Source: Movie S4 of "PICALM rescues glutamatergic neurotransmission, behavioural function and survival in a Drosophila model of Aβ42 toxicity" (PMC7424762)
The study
The authors use Drosophila expressing human Aβ42, a peptide linked to Alzheimer's disease, and test how lap, the fly version of the risk gene PICALM, affects Aβ42 toxicity and glutamate signalling.

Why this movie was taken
It belongs to a four-genotype set (reporter alone, Aβ42, lap, Aβ42 plus lap). This one should be Aβ42 plus lap (UAS-Aβ/UAS-lap; D42-Gal4/UAS-iGluSnFR). The motor neuron driver D42-Gal4 also expresses iGluSnFR (green), a sensor that brightens when extracellular glutamate rises. An intact second-instar larva is held under a cover glass in halocarbon oil, with no stimulus described. Single panel: one confocal plane of the ventral nerve cord. Stated acquisition rate 0.92 frame/s; the file has 600 frames. No clock or scale bar is visible; the sample may shift.

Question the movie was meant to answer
Does the extracellular glutamate signal change over time in this genotype, and if so where, how strongly and how often?

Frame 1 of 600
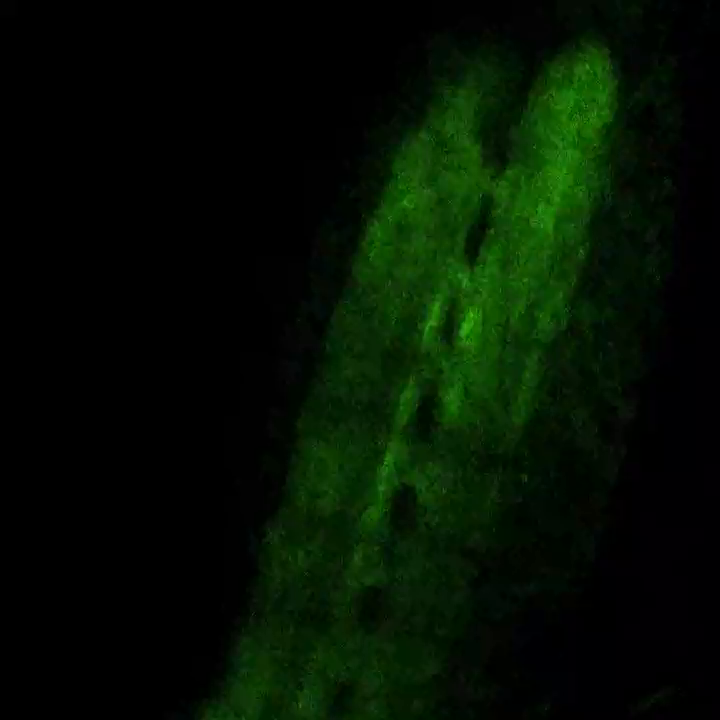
The motor neurons of this larval ventral nerve cord carry iGluSnFR on their surface, so their membranes report glutamate in the space around them. Two longitudinal bands of labelled neuropil, where motor dendrites meet other neurons' terminals, flank a row of dark midline gaps. These gaps repeat along the cord and probably hold unlabelled midline glia and tracts between segmental commissures. The brighter strips beside them are probably denser bundles of labelled neurites.

In flies, motor neurons excite muscle with glutamate, while within the cord glutamate also acts between neurons, often as an inhibitory transmitter. Glial transporters normally clear it, so release during the waves of activity that drive crawling should give brief brightening. In this genotype the motor neurons should make both Aβ42, which could disturb release or clearance, and extra lap, a clathrin adaptor that helps recycle synaptic vesicles. The movie tests what glutamate does when the two are combined.

For now the neuropil shows a modest, diffuse signal with no discrete flash. One side is brighter at one end of the cord, but a single frame cannot separate local glutamate from uneven sensor expression or a tilted cord. This is the baseline against which any rise must be judged.

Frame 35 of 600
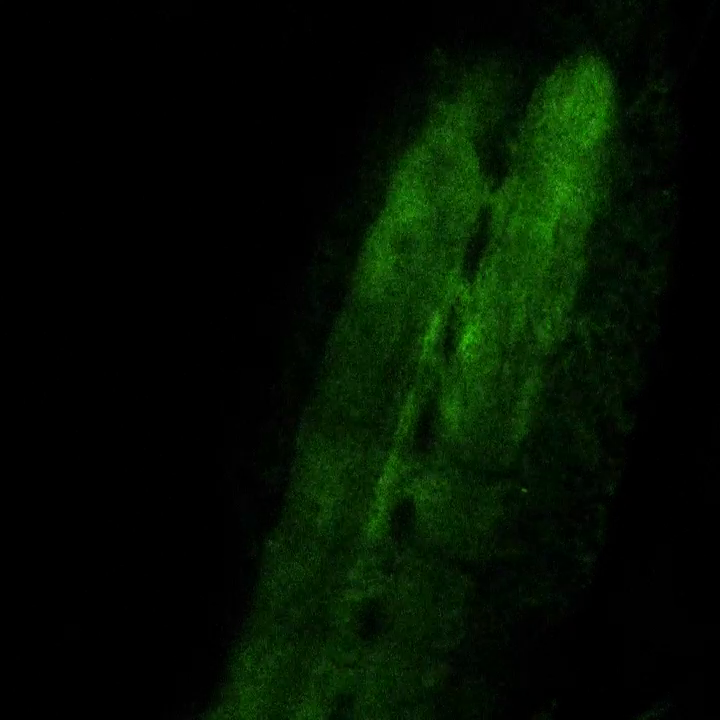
Glutamate now appears to be rising in the neuropil at the end of the cord where the two bands separate. The rise starts in the brighter band: from frame 33 its outer part gains about 20% along its length toward the tip. The outer neuropil of the dimmer band follows, and by frame 35 it carries a patch about 25% above its resting level beside the first midline gaps. The gaps and neurite bundles hold their places and the cord further along barely changes, so a tissue shift or a change in illumination explains this poorly, though a slight local focus change remains possible.

A weaker episode came earlier. The brighter band gained about 27% at frame 13 and the dimmer band less at frames 16 and 17, but the cord jolted at the same time, so refocusing may contribute there. Between these episodes the signal is steady.

Brightening on both sides at about the same level suggests that left and right circuits of neighbouring segments are active nearly together, as in fictive or real crawling waves in other larvae. The sensor sits on motor neurons, but the glutamate probably comes largely from interneuron terminals onto their dendrites. The rise is modest, and whether it spreads or clears is not yet known.

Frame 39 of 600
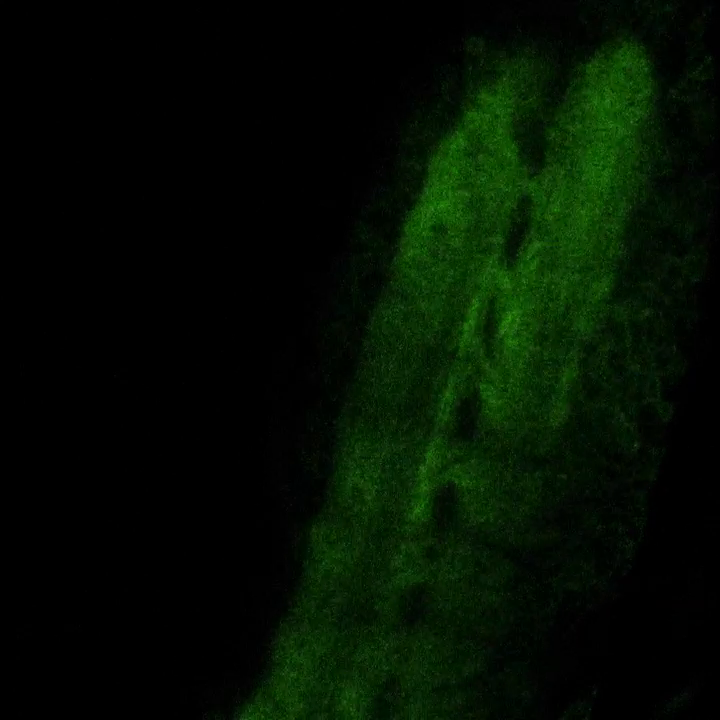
Glutamate in the separated ends of the neuropil seems to peak and then fall, a brief pulse rather than a lasting build-up. The outer patch in the dimmer band is strongest at frames 36 and 37, then fades into diffuse signal by frame 39, and the opposite band loses its bright outer strip. No bright front travels into the rest of the cord. Uptake by glial transporters, along with diffusion, probably ends the pulse once release slows.

The whole cord also slides sideways, most clearly by frame 38, probably because the unanaesthetised larva's body wall muscles contract. Muscle activity following a burst in the cord would fit, but this one coincidence cannot show cause. The movement blurs the tissue and the midline bundles dim too, so some of the fall is a focus change. Yet the bundles and gaps sharpen again at frame 39 without the patch returning, which favours a real local decline. The earlier rise now carries the same focus caution, and only a repeat would show rhythm.

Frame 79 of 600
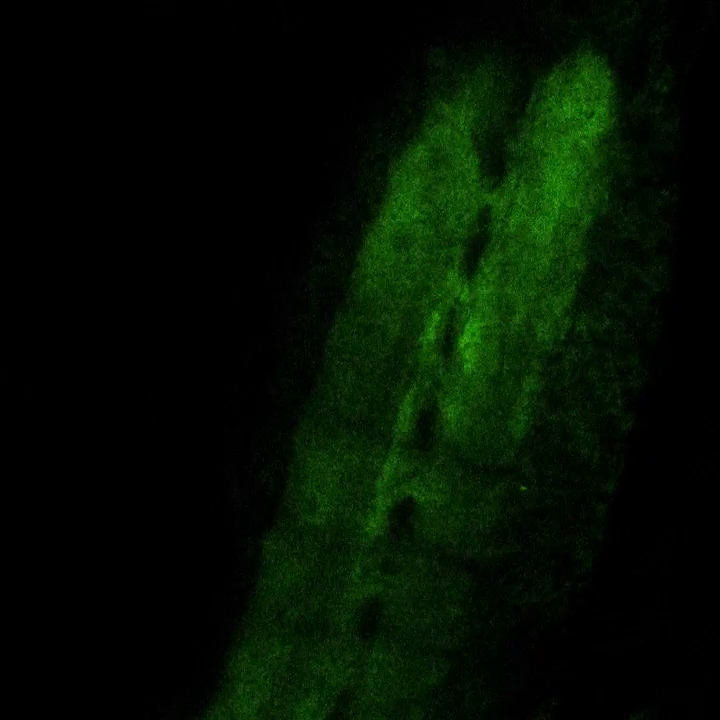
The neuropil releases glutamate again in this interval, so the earlier pulse was not a single event. At frames 52 and 53 the outer neuropil of the dimmer band rises by 40 to 50% beside the gaps further along the cord, and the brightening then moves toward the separated end, reaching the site of the first pulse by frames 54 and 55 before fading by frame 57. The opposite band hardly changes. The cord is still settling after its slide, but the patch is local and its position shifts within a still-sharp tissue, so release in neighbouring segments recruited in sequence is more likely than refocusing. From frame 58 to 77 the neuropil is quiet.

At frame 79 the separated end of the brighter band gains up to about 24% along its length, and the dimmer band gains about 15%. This looks like the start of another rise, strongest first in the brighter band, as at frames 33 to 35. Left and right circuits can be recruited unequally, as in turning movements in other larvae, but a tilted cord could also favour one side. A late frame cannot settle this.

The neurite bundle beside the third midline gap also looks brighter from frame 52. It sharpens as the cord settles and then stays that way, so a changed focal plane is more likely than sustained release there.

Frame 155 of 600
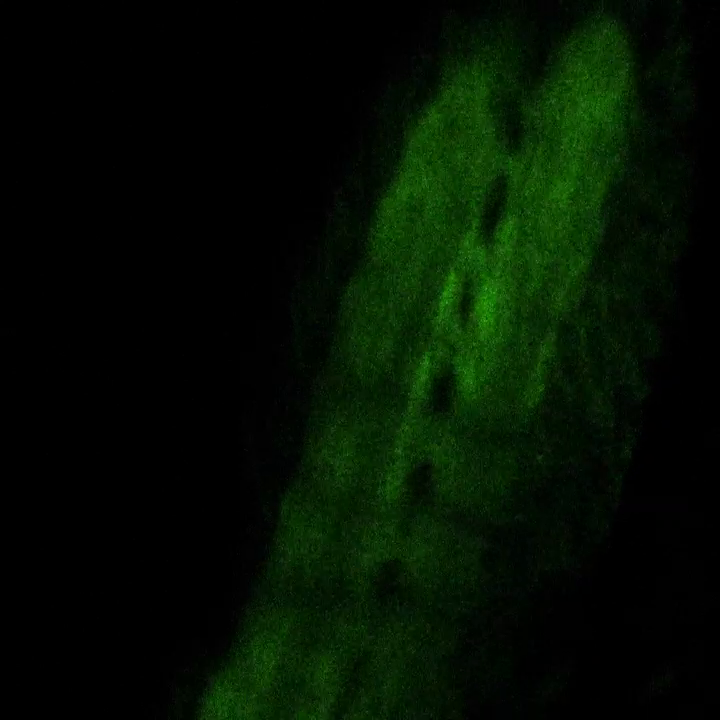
Glutamate pulses keep returning to the outer neuropil of the dimmer band. The rise at frame 79 passes from the brighter band to this site, which gains about 30% at frames 80 and 81 just before the cord slides sideways, and both fall back within several frames. Two smaller, very brief pulses follow at frames 102 and 108 while the cord is still, each brightening first beside the gaps further along and a frame later nearer the separated end. The cord then moves again from frame 113 and blurs, with only a weak edge brightening that refocusing could produce.

A stronger pulse comes at frames 143 to 146. It rises by up to 40% and again shifts toward the separated end, by about one gap's spacing per frame, while the brighter band gains only about 10%. Neighbouring segments recruited in sequence, as in crawling waves in other larvae, would give this order.

By frame 148 the patch has faded and the cord begins a large slide along its axis, still under way at frame 155. A motor burst followed by body wall contraction would fit. The far end looks brighter on the dimmer side, but tissue previously out of view has entered there, so local release is unproven.

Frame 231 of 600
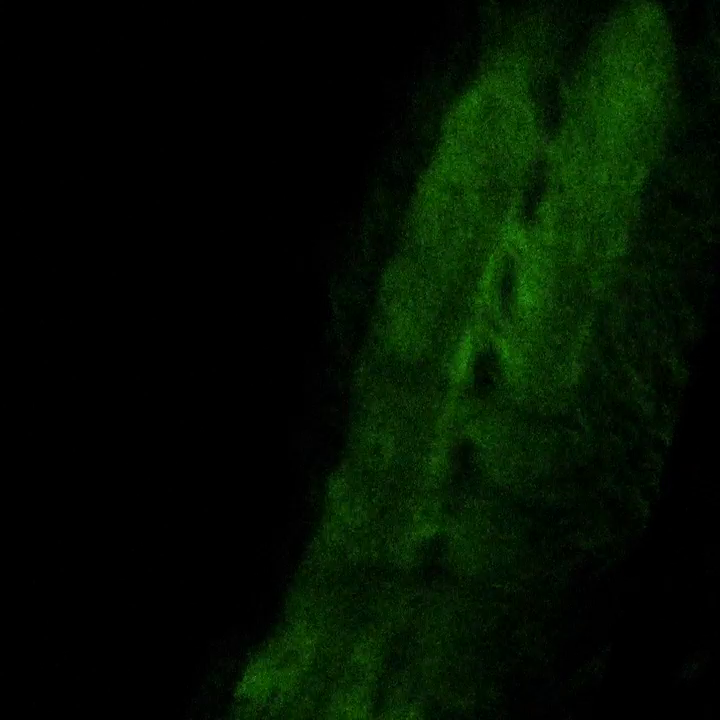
Glutamate rises twice more in the outer neuropil of the dimmer band, so release there clearly recurs. The first pulse begins beside the gaps further along at frame 189, reaches the part nearer the separated end by frame 192 at nearly 50% above rest, and has mostly faded by frame 196. The brighter band takes part more weakly, gaining about 19% at its tip at frame 191. The cord moves a little during the rise and then slides far sideways, so the fading overlaps with blur, but by frame 206 the tissue is sharp and the patch is gone.

The second pulse follows after only about 33 frames. At frame 224 the further patch brightens by about 38%, at frame 225 the nearer one by about 45%, and the tip of the opposite band gains about 17% at frame 226. Both pulses move toward the separated end, as at frames 143 to 146. Interneuron terminals in segmental motor circuits firing in sequence are a plausible source, with uptake then clearing the transmitter.

By frame 231 the cord has slid along its axis and sideways, probably through body wall contraction, a few frames after the pulse. The same far-end tissue enters view and again looks bright on the dimmer side, so release there cannot be told from strong sensor expression. This genotype alone cannot show what lap changes.

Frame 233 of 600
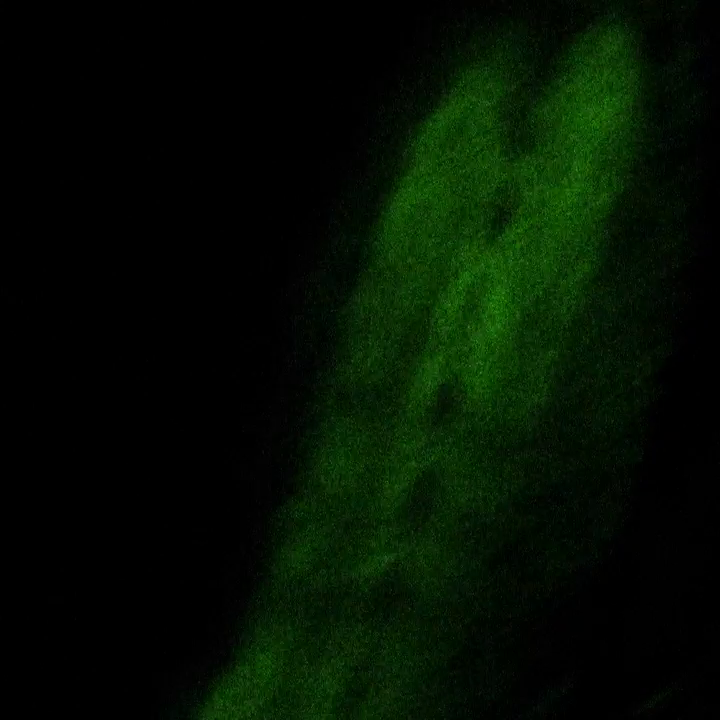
The larva is still moving its nerve cord, and no new glutamate pulse stands out. Within two frames the cord slides partway back along its axis, so the far-end tissue begins to leave view again, and it also moves sideways. Body wall muscles relaxing, or contracting elsewhere, probably pull it; such movement implies motor activity but does not show glutamate release in this plane.

The third midline gap loses its dark centre while the bundles around it blur into a broader signal. Tissue sliding through the focal plane explains this better than release, because the gap's outline changes along with its brightness. The brighter band strengthens slightly along its inner part, but this comes with the same refocusing and cannot be counted as a glutamate rise.

The bright far-end patch on the dimmer side softens as it moves with the tissue. That fits dense sensor-bearing neurites there, although brief release remains possible.

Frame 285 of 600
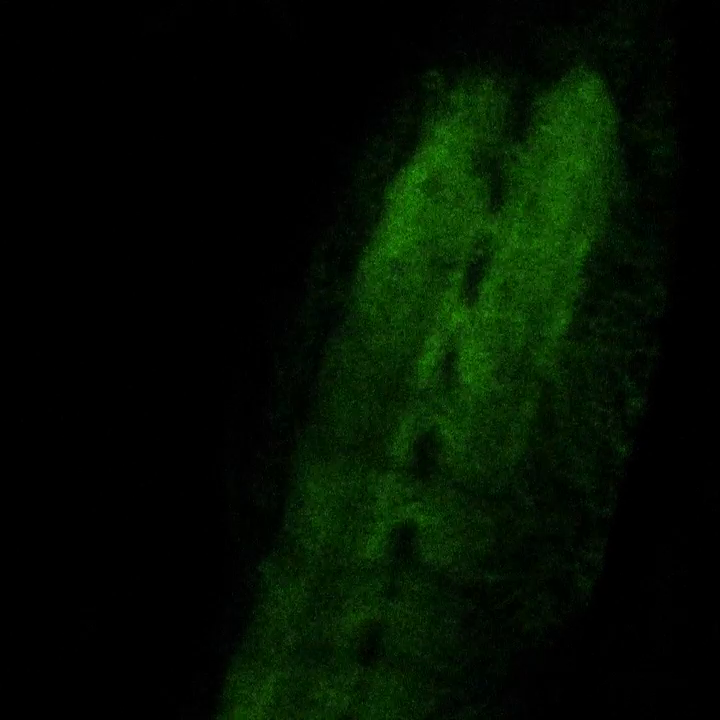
Glutamate rises once more in the outer neuropil of the dimmer band, after a quiet stretch of about 40 frames. The cord is back in position by frame 242, and through frame 279 its neuropil stays near baseline while the midline gaps and bundles remain sharp. At frame 281 a patch beside the gaps further along gains about 39%. It fades as the part nearer the separated end rises by about 35% at frame 282, and by frame 285 the bright strip lies mostly along the outer edge near that end. The tip of the brighter band also gains about 19% at frame 283 and is back to rest by frame 285.

This is the same site and the same direction of travel as the pulses at frames 143, 189 and 224. A local circuit that fires repeatedly, with neighbouring segments recruited one after another, fits well; the source is probably interneuron terminals onto motor dendrites, with uptake restoring baseline between bursts. Pulses at this site have come anywhere from a few frames to about 57 frames apart, so they recur without a fixed rhythm.

The tissue is sharp when the pulse starts, and the midline bundles soften only at frame 285, so defocus cannot explain it.

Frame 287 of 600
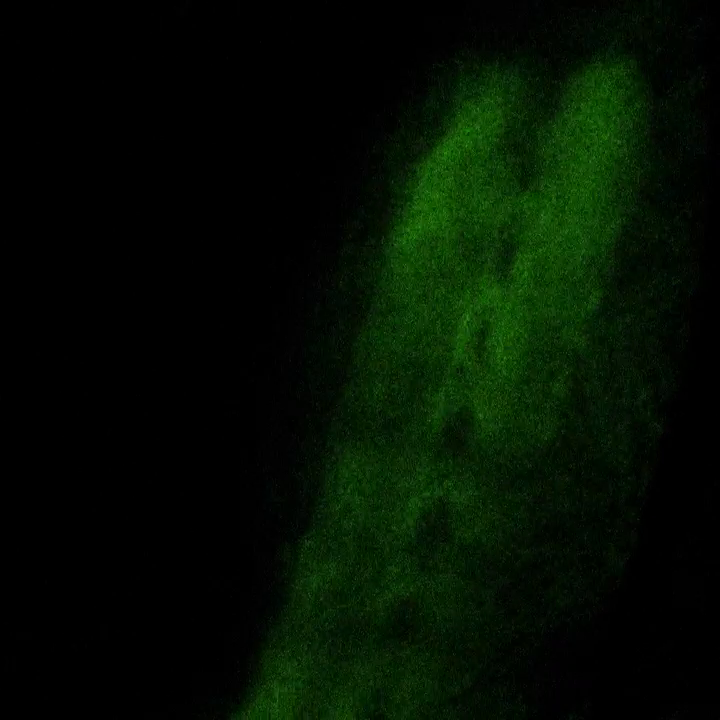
The glutamate rise in the outer neuropil of the dimmer band continues, and the larva then moves its cord, repeating the order seen at frames 36 to 38. At frame 286 the midline gaps and bundles are clear while the outer strip stays about 30% above rest near the separated end. Local release onto motor dendrites remains the better reading.

By frame 287 the cord has slid sideways and along its axis toward its separated end, bringing the far-end tissue, again bright on the dimmer side, into view. A burst in motor circuits followed by body wall contraction would give this order, which has now been seen after several pulses, but repeated timing alone cannot prove that one causes the other.

The strip is now dimmer and more diffuse, yet still stands out from the neuropil beside it. The bundles and gaps blur at the same time, so glutamate clearance cannot yet be separated from loss of focus.

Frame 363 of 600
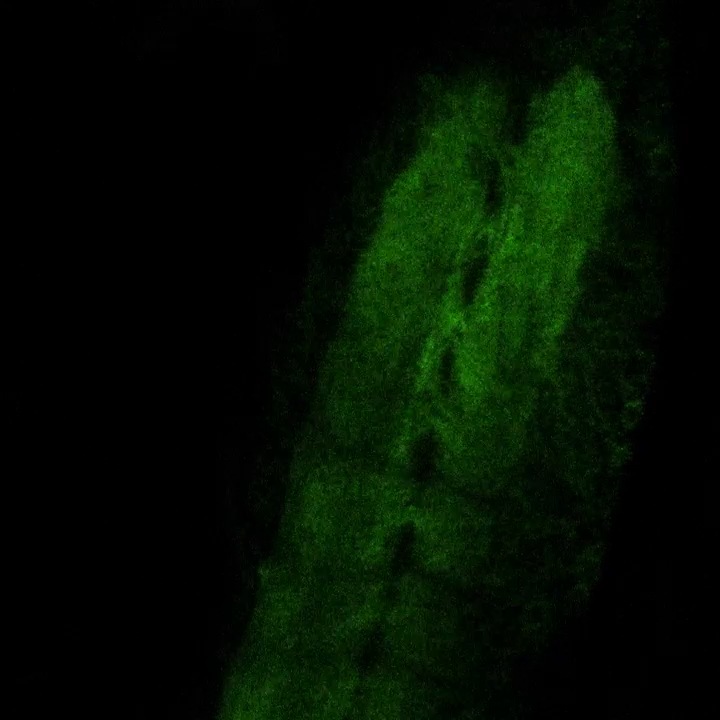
Extracellular glutamate in the outer neuropil of the dimmer band falls back to baseline after the last burst, and then stays there for the rest of the interval. The strip lingers at its tip until about frame 292 and is gone by frame 296. By frame 300 the cord is back in place with sharp midline gaps and bundles, so the loss points to real clearance, probably by glial uptake, within about 15 frames of the pulse's start.

The larva's body wall probably contracts again at frames 322 to 325, pulling the cord far along its axis. This time no local patch precedes the shift: through frame 322 the outer neuropil stays within a few percent of rest, unlike the shifts near frames 155 and 231, which came after pulses. Movement therefore does not require a visible pulse in this plane. As the cord returns, at frames 329 to 331, both bands brighten broadly together, which fits refocusing better than release.

The far-end tissue again looks bright on the dimmer side. This has happened each time it has entered view, which favours dense sensor-bearing neurites over coincident release. From frame 338 to 363 the neuropil stays quiet.

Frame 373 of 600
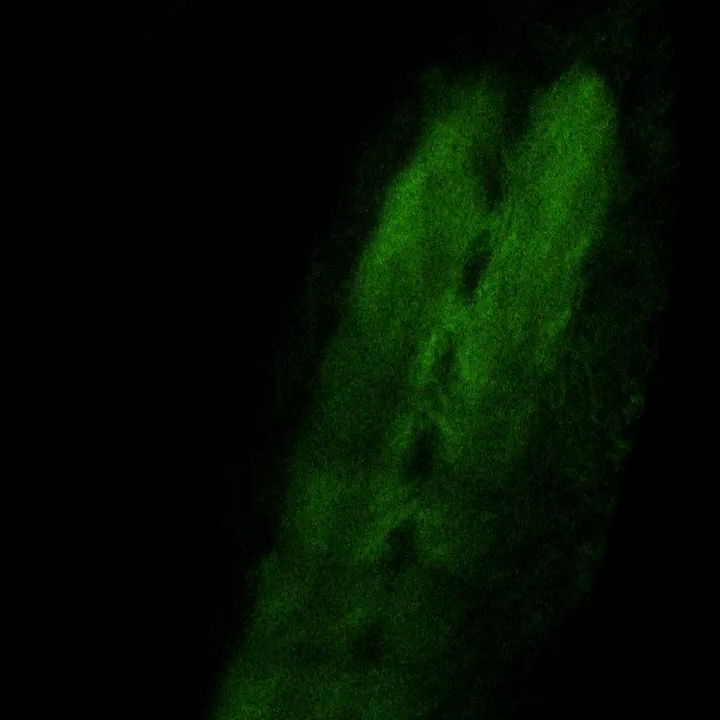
The dimmer band's outer neuropil releases glutamate again, and this is the cleanest pulse so far. It stays at baseline through frame 368. A patch beside the gaps further along then gains about 28% at frame 369, the whole strip is bright at frame 370, and the part nearer the separated end peaks at frame 371, about 55% above rest. The gaps and neurite bundles remain crisp and the cord is nearly still, so defocus cannot explain it. It comes after a quiet period of nearly 90 frames, much longer than the gaps before it, so release at this site recurs irregularly.

The bright zone moves toward the separated end by roughly one gap's spacing per frame, and by frame 372 it has reached the tip, where the opposite band also gains about 16%. Neighbouring segments recruited in sequence, as in crawling waves in other larvae, would produce this, and the earlier pulses at frames 143, 224 and 281 ran the same way.

By frame 373 the patch has faded to a diffuse edge. Uptake probably contributes, but the midline softens too as the cord begins to move, so clearance is not yet separable from lost focus.

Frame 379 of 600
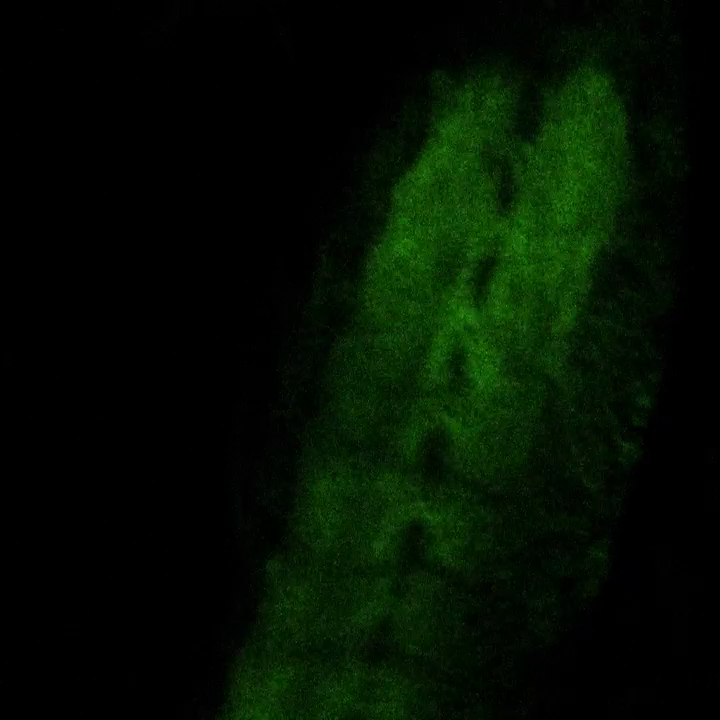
Glutamate released in the latest burst is now clearing from the outer neuropil of the dimmer band. The strip beside the first midline gaps is still visible at frame 373 but clearly weaker by frame 374, while the gaps and neurite bundles stay distinct. That suggests part of the decline is real, probably uptake and diffusion once release stops, and answers some of the doubt left at frame 373.

The larva's movement then blurs the cord at frame 375 and carries it sideways. Midline detail returns by frames 378 and 379 without the strip; only a faint spot lingers at the outer edge near the second gap. The outer part of the opposite band also looks more even, but the gaps have changed shape and membranes outside the neuropil have sharpened, so the focal plane probably differs slightly.

This is one more pulse at this site closely followed by cord movement. A motor burst driving body wall contraction remains plausible, though timing alone cannot prove it.

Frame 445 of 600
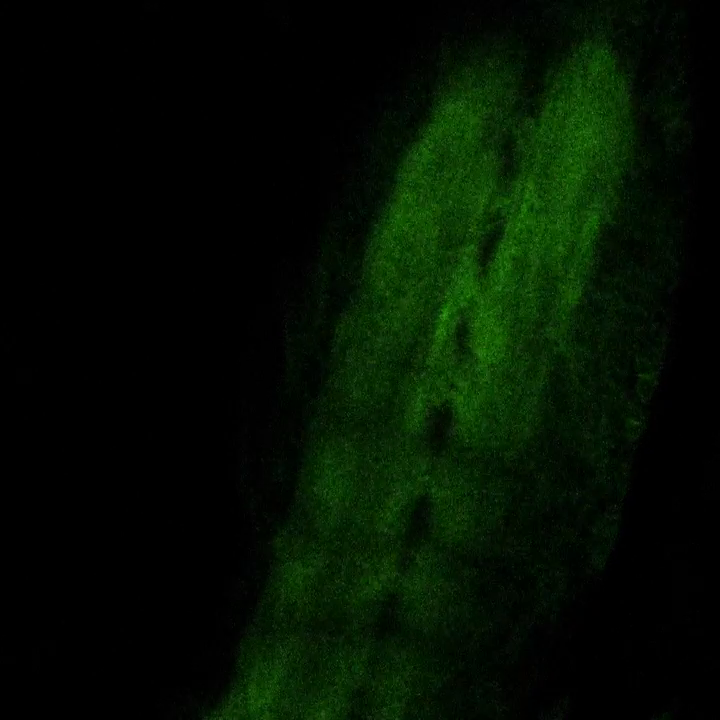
The neuropil rests at baseline for most of this interval and then releases glutamate once more near its end. The midline gaps, bundles and fine membranes outside the neuropil are sharp again from frame 390, and through frame 438 the outer edge of the dimmer band shows no local patch, so release and uptake are in balance. A small bright spot at that edge keeps its place in these sharp frames, so it is probably sensor-dense neurites rather than release. At frames 404 to 406 the larva jolts its cord with no pulse before it, as at frames 322 to 325; the weak brightening afterward covers both bands and fits refocusing.

At frames 440 to 442 the outer neuropil beside the first gaps brightens again. It gains up to about 42% at frame 441, then the bright zone extends along the edge toward the separated end, while the opposite band barely changes. A sequential burst in neighbouring segments, as at frames 369 to 372, is the likely cause.

The cord starts to slide as the pulse ends, and by frame 443 the larva has pulled it along its axis. The midline blurs, the strip fades, and at frame 445 the far-end tissue is in view, bright on the dimmer side. A motor burst followed by body wall contraction would give this order.

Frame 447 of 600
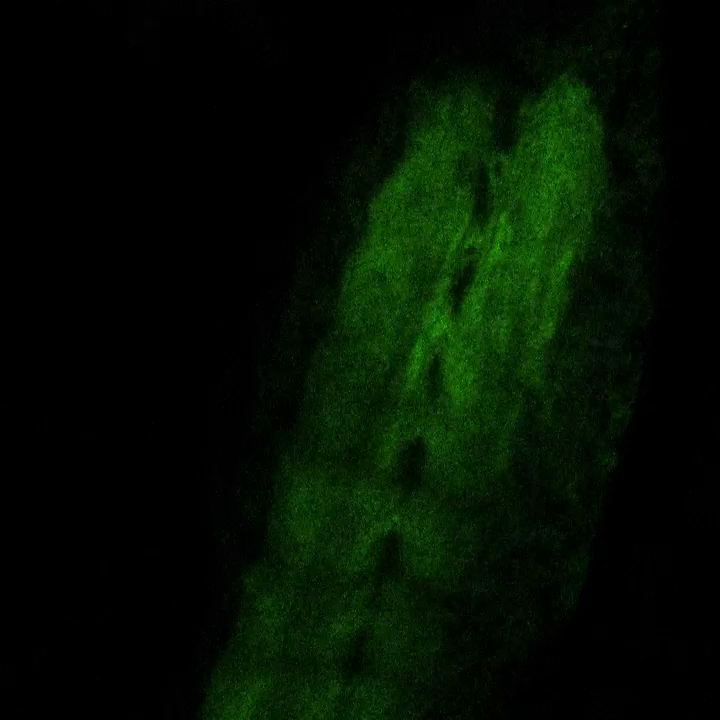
The larva's body wall is probably relaxing and letting the nerve cord slide back, with no new glutamate pulse visible. Over two frames the cord moves along its axis away from the separated end and also sideways, reversing the pull seen at frame 445, and the bright far-end tissue on the dimmer side begins to leave view, as it did at frame 233.

The midline blurs at frame 446 and is crisp by frame 447, when the first gaps, the neurite bundles beside them and fine cross-links between them stand out. These links are probably labelled neurites crossing the midline. The outer strip of the brighter band sharpens too, so its apparent gain is better explained by refocusing than by release.

The dimmer band's outer neuropil beside the first gaps is fairly even and at its resting level, so the glutamate released at frames 440 to 442 has cleared within about five frames, probably through uptake and diffusion.

